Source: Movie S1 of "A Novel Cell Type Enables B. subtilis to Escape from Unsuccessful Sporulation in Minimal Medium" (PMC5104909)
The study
The author grows B. subtilis for a long time into stationary phase, mainly in S7 50 minimal medium at room temperature (25 °C), and uses microscopy to examine small round cells found in these cultures beside rods and sporulating cells, and how they relate to sporulation.

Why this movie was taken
To follow individual small round cells after nutrients are renewed. Cultures containing them were diluted into fresh growth medium and grown for 60 min at room temperature before imaging on agarose pads. The strain is not stated for this movie; it is probably wild type. The images are greyscale transmitted light, with no fluorescent marker. Three fields are shown side by side, apparently matching three figure panels chosen for the starting size of the small round cell: medium (left), large (middle) and tiny (right); this order is inferred. Other cells are also in view. There are 8 frames, one every 30 min, played at 2 frames/s. No clock is printed. Scale bars 2 µm.

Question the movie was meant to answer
What do small round cells of different starting sizes do over time after being given fresh medium?

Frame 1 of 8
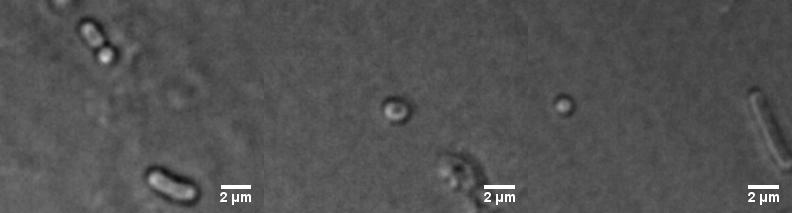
Bacillus subtilis normally holds its rod shape by inserting peptidoglycan along the cylinder, guided by MreB-associated synthesis complexes, and divides at mid-cell using FtsZ. When starved, it can also divide near one pole and build a dormant endospore. The small round cells in these long stationary cultures fit neither form obviously: they could be spores, products of polar division, wall-compromised cells or dying remnants. Fresh medium tests which, because a viable cell should rebuild its wall, elongate and divide, a spore should first lose its refractility as it germinates, and a dead cell should stay inert.

After an hour in new medium, the round cells are still round. One roughly 1 µm across touches the end of a short rod, perhaps as a polar division product, although chance contact would look the same. A larger one, about 1.5 µm wide, has uneven contents, while the isolated cell in the third field is nearer 1 µm. Their bright interiors suggest dense contents, but brightness also depends on focus, so this frame cannot separate spores from compact vegetative cells. Nearby rods provide an internal comparison for growth; the long one is paler, possibly less dense, and the granular body near the larger round cell is probably a damaged cell or debris.

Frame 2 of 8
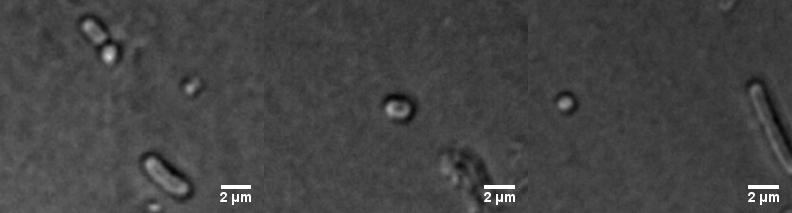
The larger round cell is probably beginning to leave its spherical state: its outline is now slightly oval, with contents still uneven. If this is growth, new wall is being added more along one axis than the others, the first step in regaining a cylinder. In other work, MreB-linked synthesis reinforces such an axis once a slight asymmetry exists. Turning or refocusing of an already oval cell could look similar, so continued lengthening is the test. The round cell touching the short rod may also be slightly longer, and the two remain together.

The smallest round cell has not visibly changed. It could be in a longer lag while it rebuilds ribosomes and wall precursors, or be dormant or dead. The long rod beside it seems to extend slightly further, suggesting that the medium supports growth, although its far end is out of view. The small body now distinct near the other rod probably came into focus from the earlier blur; it need not be a newborn cell.

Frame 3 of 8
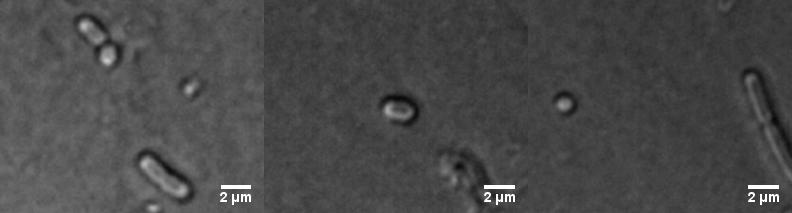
The larger round cell is now clearly growing as a rod. It has lengthened again in the same direction, to roughly 2 µm, while its width has barely changed. Two successive steps along one axis make turning or refocusing an unlikely explanation and favour growth, with new peptidoglycan probably going mostly into the side wall. The cell therefore looks viable and needed no visible spore-like germination step.

The round cell against the short rod is also enlarging. It is now about 1.25 µm long, roughly a quarter longer than at the start, and in this interval it also broadens slightly, so its elongation is slower and less strictly along one axis than in the larger cell; focus could contribute to the broadening. Its neighbour lengthens slightly and they stay joined or touching.

The long rod has extended, and a notch about 3 µm from its visible pole probably marks a division septum, normally built by FtsZ-directed wall synthesis. The medium thus supports growth and probably division. The smallest cell is still round and has enlarged little if at all, so it could be in a longer lag, dormant or dead, but it is not short of nutrients.

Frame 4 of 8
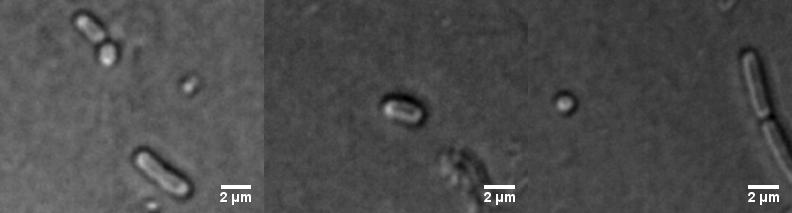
The larger former round cell is now a short rod: it has lengthened to roughly 2.5 µm at nearly constant width, adding about half a micrometre in this interval. Growth confined to one axis suggests organised side-wall synthesis, probably guided by MreB, rather than mere swelling with water. Its paler centre may mean that its contents are becoming less dense as it grows, though focus affects this too. It shows no constriction yet.

The notch in the long rod has become a clear gap, supporting division there. The daughter with the visible pole has grown from a little over 3 to about 4.5 µm, and the slight bend at the junction suggests that autolysins are splitting the shared wall.

The round cell against the short rod is now oval, about 1.4 µm long and half as long again as it is wide. Its width held steady in this interval, which argues against swelling and for the same side-wall growth as in the larger cell, at a slower pace; its neighbour lengthens by a similar fraction. The smallest cell is still round and bright but looks slightly larger than at the start, a change too small to separate growth from focus, so lag, dormancy and death all remain possible.

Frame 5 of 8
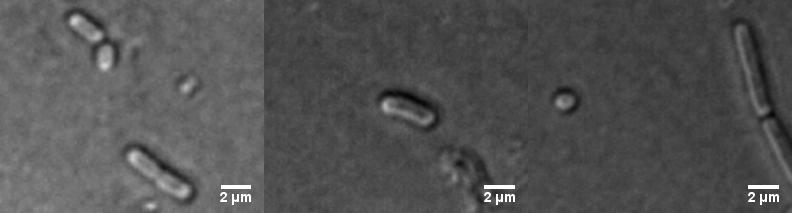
The smallest cell is now probably leaving its long lag: it is no longer quite round, measures about 1.25 µm against 1 µm at the start, and shows a paler centre inside a bright rim. It has broadened as well as lengthened, so new wall may not yet be going into one axis, and focus may account for some of the broadening; continued lengthening is the test. If it is growing, it is alive, and it took much longer to start than its neighbours.

The round cell beside the short rod keeps elongating, from about 1.4 to 1.7 µm at constant width. Its long axis lies at an angle to its neighbour's, so the two cells seem to grow independently although they still touch.

The larger former round cell has reached about 3.6 µm, roughly two fifths longer in this interval. The visible daughter of the long rod grew by a similar fraction, to about 6 µm, suggesting that the recovered cell now grows at a normal vegetative pace. It bends slightly but shows no clear constriction. The free rod in the first field has also lengthened, and a mid-cell indentation probably marks a developing septum.

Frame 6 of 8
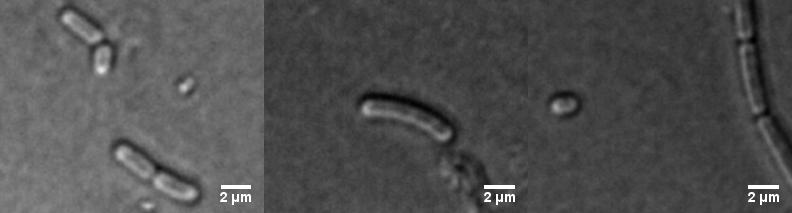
The smallest cell is now clearly growing along one axis. It goes from about 1.25 to 1.7 µm with little further widening, and the slight enlargement of the previous interval is continued as true elongation; turning of an already oval cell is less likely with this steady progression. It was therefore dormant or slowly recovering, not dead, and it shows no obvious spore-like loss of brightness beforehand.

The larger former round cell has grown from about 3.6 to 6 µm or slightly more, its largest proportional gain so far. Wall synthesis may have caught up with renewed biosynthesis, but the smallest cell also makes its largest gain now, so a shared cause, such as better conditions on the pad or a longer interval between images, is possible. Its smooth curve may mean slightly uneven side-wall growth or drag from the agarose. It still shows no clear septum, although an early cross-wall could be invisible here.

The round-derived cell beside the short rod lengthens only slightly. The free rod's indentation has become a distinct division gap, and the long rod's visible daughter now has a new junction, confirming continued vegetative cycling.

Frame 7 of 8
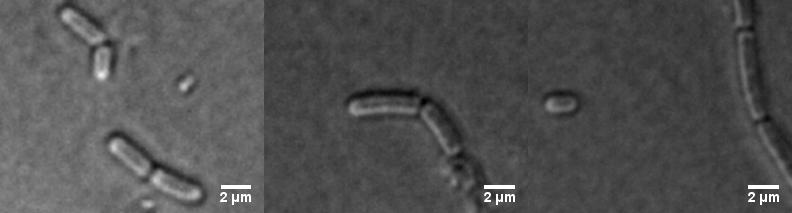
The larger former round cell has completed a division, so its recovery extends from rod growth to the full vegetative cycle. A sharp gap separates two daughters of about 4.8 and 4.2 µm, near mid-cell rather than at a pole as in sporulation. FtsZ-directed septum synthesis was therefore probably already under way half an hour ago, unseen: *B. subtilis* can build a flat cross-wall before its outline pinches. The daughters now meet at a steep angle, probably because autolysins have split part of the shared wall and released bending built up during growth, perhaps against the granular body that the far daughter's tip now reaches.

The smallest round cell has lengthened again along the same axis, to about 2 µm without widening, which confirms viability and makes turning unlikely. The cell beside the short rod elongates by a similar fraction, to about 2.3 µm. The free rod's daughters and the long rod's segments keep growing, while the tiny separate body remains inert.

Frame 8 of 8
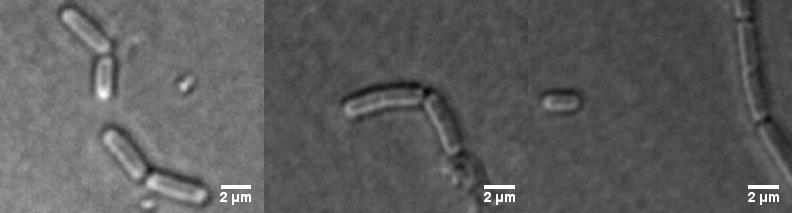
All three round cells now grow as rods, so in this small sample the round form is a reversible, viable state. The cell beside the short rod makes its largest gain, from a little over 2 to about 3 µm at constant width; its neighbour also speeds up, so shared conditions may contribute. The smallest has reached nearly 2.5 µm, still undivided. Recovery was faster the larger the starting cell: the two larger cells began lengthening early, the largest at the higher rate, and the smallest began last. Smaller cells may hold fewer ribosomes and reserves, but one cell per size cannot establish this.

The daughters of the largest cell add only about a tenth to their combined length, the free one reaching about 5.5 µm. The smallest cell and the long rod's complete segment also gain only about a tenth, so the slowing is probably shared rather than special to recovered cells. A faint mark midway along that roughly 6.5 µm segment is probably a new division septum. The free daughter of the largest cell curves more, probably as elongation pushes against the agarose and the granular body. The free rod's daughters lengthen and hinge further at their shared pole, consistent with partial wall splitting. The tiny separate body remains inert. No round cell showed obvious spore-like germination, but their origin remains unresolved.

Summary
*Bacillus subtilis* keeps its rod shape by directing new wall into the cell's sides, probably through MreB-linked synthesis, and divides near mid-cell with FtsZ. Here, in fresh medium, three round cells re-enter this programme at different speeds. Times count from the first image, after about an hour in new medium.

The largest cell, about 1.5 µm, is slightly oval by 30 min, a short rod by 90 min and about 6 µm long at 150 min. At 180 min it has divided near its middle, and both daughters keep growing, though slowly at the end. The round cell touching a short rod lengthens gradually from the first interval, is clearly oval by 90 min and reaches about 3 µm at 210 min. The smallest stays round through 90 min with at most slight enlargement, is slightly oval at 120 min, clearly elongates by 150 min and reaches nearly 2.5 µm. Meanwhile, ordinary rods elongate and divide, showing that the medium supports growth. Two tiny separate bodies stay inert.

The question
All three round cells become growing rods, so this form can be viable and reversible. Frames 2-4 show the largest elongating and frame 7 its division; frames 2-8 show the medium cell elongating more slowly; and frames 5-8 show the smallest doing so after a long lag. Larger starting size went with faster elongation over the first 120 min (length rising about 2.5-fold, 1.75-fold and 1.25-fold), and only the largest divided.

The movie answers clearly what these three cells do. It answers only partly how size matters, with one cell per class, inferred panel order and no printed clock. It does not establish their origin, how common recovery is, or whether the two smaller cells can divide.

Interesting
1. The smallest cell hardly changes for about 90 min, enlarges slightly in both directions, then elongates. It may need to rebuild ribosomes or wall precursors, or complete a chromosome. The slow start is clear, its cause a guess. Ribosome and DNA reporters, with many cells tracked by starting size, could test this.

2. The largest cell reaches about 6 µm without a visible septum, whereas the free rod already has a division gap at a similar length. Division may lag behind elongation during recovery, perhaps awaiting chromosome segregation or FtsZ. Confidence is low, because an early septum can be invisible here and one ordinary long-rod segment also reaches about 6.5 µm before a faint septum-like mark appears in the last frame. FtsZ-GFP with membrane and DNA stains would show when the septum forms.

3. None of the round cells puts out a narrow rod from a local bulge, as artificially wall-depleted spheres do when rod shape returns [PMC5854468]; each lengthens as a whole. They may therefore be very short cells that kept their wall machinery. In other work, starved non-sporulating *B. subtilis* shortens to an almost coccoid form while still dividing [PMC6385201]. The medium cell, touching a rod's pole throughout while both grow at an angle, may instead be a polar division product that kept a complete chromosome, unlike a typical DNA-free minicell. The growth is clear, the origin uncertain. Membrane and DNA staining, plus filming from before the round cells form, could test it.

